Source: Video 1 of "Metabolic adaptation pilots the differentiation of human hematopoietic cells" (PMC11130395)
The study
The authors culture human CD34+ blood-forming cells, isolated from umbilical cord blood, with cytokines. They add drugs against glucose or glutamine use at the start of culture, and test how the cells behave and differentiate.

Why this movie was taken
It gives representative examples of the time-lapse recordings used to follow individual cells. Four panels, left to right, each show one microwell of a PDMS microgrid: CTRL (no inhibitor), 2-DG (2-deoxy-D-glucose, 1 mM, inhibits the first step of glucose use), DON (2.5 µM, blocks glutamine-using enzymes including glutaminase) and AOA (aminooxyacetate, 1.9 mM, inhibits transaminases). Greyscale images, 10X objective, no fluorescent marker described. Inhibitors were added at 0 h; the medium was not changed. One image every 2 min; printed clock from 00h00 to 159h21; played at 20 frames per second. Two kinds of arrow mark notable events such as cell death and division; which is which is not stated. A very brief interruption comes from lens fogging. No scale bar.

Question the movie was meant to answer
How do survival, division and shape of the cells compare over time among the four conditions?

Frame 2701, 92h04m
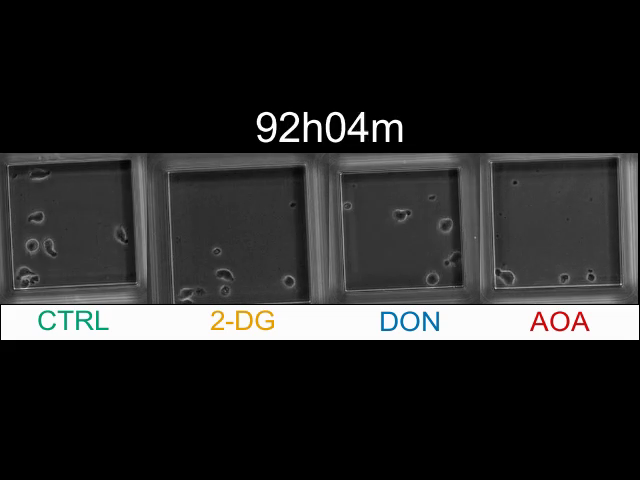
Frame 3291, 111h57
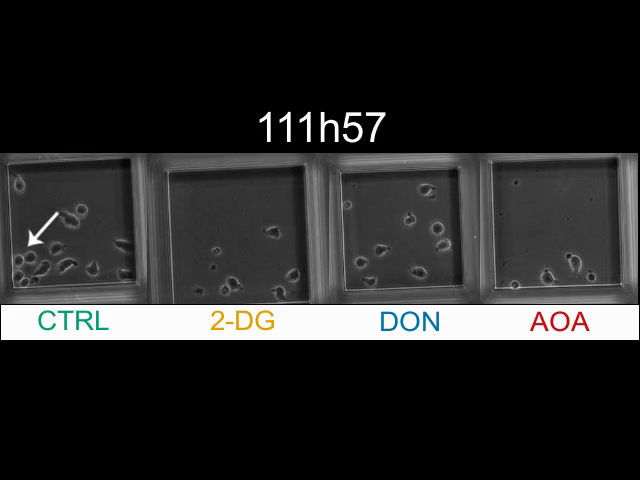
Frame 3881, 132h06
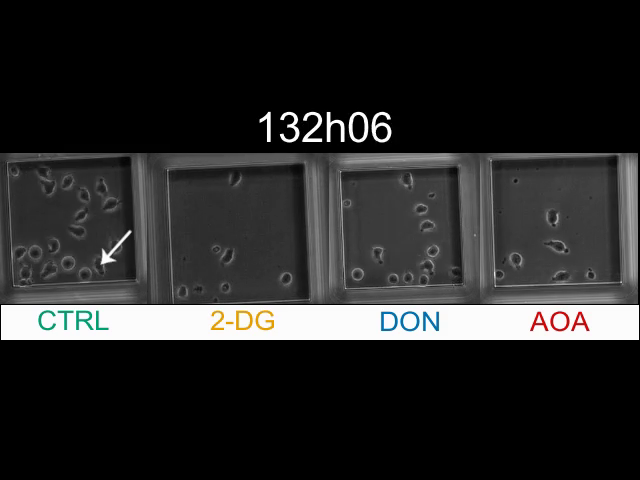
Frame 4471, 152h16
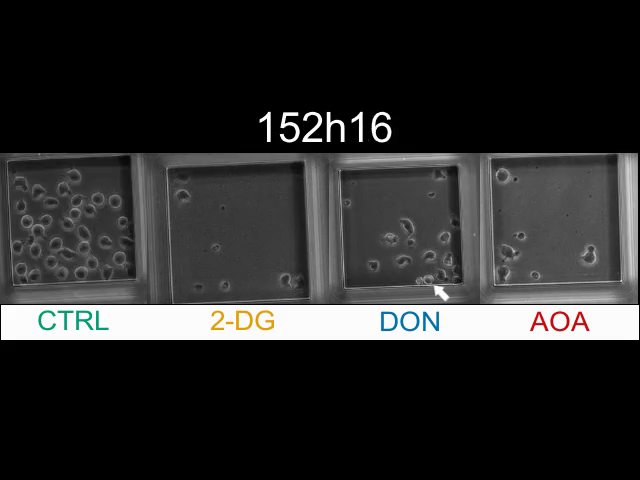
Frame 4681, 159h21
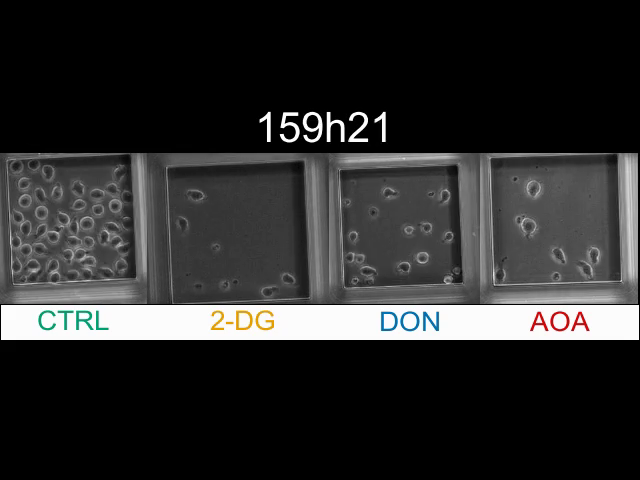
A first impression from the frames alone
Four 2-DG cells migrate for about 81 h without dividing or dying, after divisions had occurred in that well. Seen: after the death at 78h10 four polarised cells keep crossing the well to 159h21 with no gain or loss, while the other wells keep dividing. Established: migration and growth both cost ATP, but growth also needs sugars for nucleotides and glycoproteins. Inference: these cells crossed at least one cycle and then stopped, which suggests dilution of a reserve, a loss of glycosylated cytokine receptors, or differentiation into a motile non-dividing type, rather than an immediate energy block. The medium was not changed, so 2-DG should still have been present. One well cannot show that the drug caused it.

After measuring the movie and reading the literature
Four drug-treated blood progenitors live on without dividing
In the one well shown with a glucose-blocking drug, four of four human blood-forming cells stayed alive for about 78 hours without dividing or dying, which fits the slow division and flat cell number the authors already plot for that drug.

What cannot be tested comes first: there is one 2-DG well, no washout, no mannose, no marker and no second movie, so neither the cause nor any drug effect can be established here.

What is seen is four cells in one well. After a dying cell becomes a ghost at about 81 h (marked at 78h10), no decoded frame shows more than four living cells, by eye or by a texture measure (0 of 287 frames), and no new corpse appears. The same measure shows covered area flat in this well while it rises about 3.8-fold in control, 2.4-fold in DON and 2.3-fold in AOA. A daughter would remain visible and a death leaves a remnant, so balanced gains and losses are unlikely at 16-min sampling. Two earlier automated counts disagreed, but they counted debris or failed their control.

Two parts of the description go too far. A lower-right spot is occupied in every decoded frame from 53 to 159 h, often by a round cell, so about three of the four roam. And the claim that these cells had crossed a cycle cannot hold for all five cells present before the last death: after one early loss, three founders and two divisions, near 51 h and 75 h, leave at least one undivided founder. It is among the survivors unless it was the one that died, which I could not settle.

The ordinary account is the paper's own. 2-DG cells start dividing after 48 h, then divide rarely and die often, so number stays flat (Fig 1C). By rates read by eye, four cells would give about one division and none roughly 30% of the time. Against this, no death was less expected, near 10%, and the late curves do not balance exactly. The pooled division curve still rises after 80 h, so there is no general stop. Two donors were mostly undivided at 96 h, a third was not.

Motility without division is normal for CD34+ cells in their first cycle of 35-80 h. Loss of KIT glycosylation is known in gastrointestinal tumour cells and remains untested here; the source's alpha-ketoglutarate rescue does not point to it. Bulk 2-DG cultures do change markers, but these four cells carry none.

What is left as new is small: 4 of 4 cells with neither event for about 78 h. The authors' count tables could show how common that is.

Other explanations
(a) Lasting stop after at least one cycle (reserve dilution). For: two divisions by 75 h, none after 81 h; area does not grow. Against: at least one of five pre-death cells was undivided; the pooled 2-DG division curve still rises after 80 h. About 8%. Untested.
(b) Loss of glycosylated cytokine receptors such as KIT. For: 2-DG lowers surface KIT and mannose rescues growth in GIST cells. Against: other cell type; no receptor data here; in the source, alpha-ketoglutarate, not a sugar, restored 2-DG gene expression and markers, although many 2-DG cells still look undivided with it in Fig 6A. About 7%. Untested.
(c) Differentiation into a motile non-dividing type. For: in bulk 2-DG cultures CD133 is lower at day 4 and CD36 higher and CD15 lower at day 7. Against: those cells had the drug removed at day 4; no marker in the movie; polarised motile shape is normal in dividing CD34+ cells. About 7%. Untested.
(d) Counting artefact or balanced division and death. Against: 0 of 287 frames above four, no new corpse. About 3%.
Donor variation is not excluded: donor 2 mostly undivided in 2-DG at 96 h, donor 3 divided much more.

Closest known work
PMC11130395 (source, opened): same drug and assay; low division and flat population reported. Left as new: only the single-well detail, 4 of 4 cells with neither event for about 78 h.
PMC5531424 (opened, passages): same laboratory, untreated CD34+ microwell time-lapse; founder division at 35-80 h, median 58 h; stable polarised, round and switching cells. Differs: no inhibitor.
PMC4364009 (opened, passages): 2-DG lowers KIT glycosylation and surface KIT; mannose rescues growth. Differs: GIST lines.
PMC4381583 (abstract opening only): tumour-cell motility depends on glycolysis; opposite direction, different cells.
PMC9604949 (search entry only): related CD34+ fate study.
Searches: checks.

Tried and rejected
Two background-subtraction counts: the first gave 5-9 objects in 2-DG from corpses, debris and wall; the second failed its positive control, with CTRL falling to 0 as it filled. Both went against a count of four but are invalid. Replaced by the background-free texture measure, whose area rises in the three growing wells; its object counts are still unreliable in crowded CTRL.
Full lineage tracing: 16-min sampling leaves swaps unresolved at the lower right and lower edge. I could not prove which of five cells died; a daughter of the 75 h division looks likeliest.
Full-rate tracking, the first reader's own refuting test, could not be done because only every 8th frame is decoded.

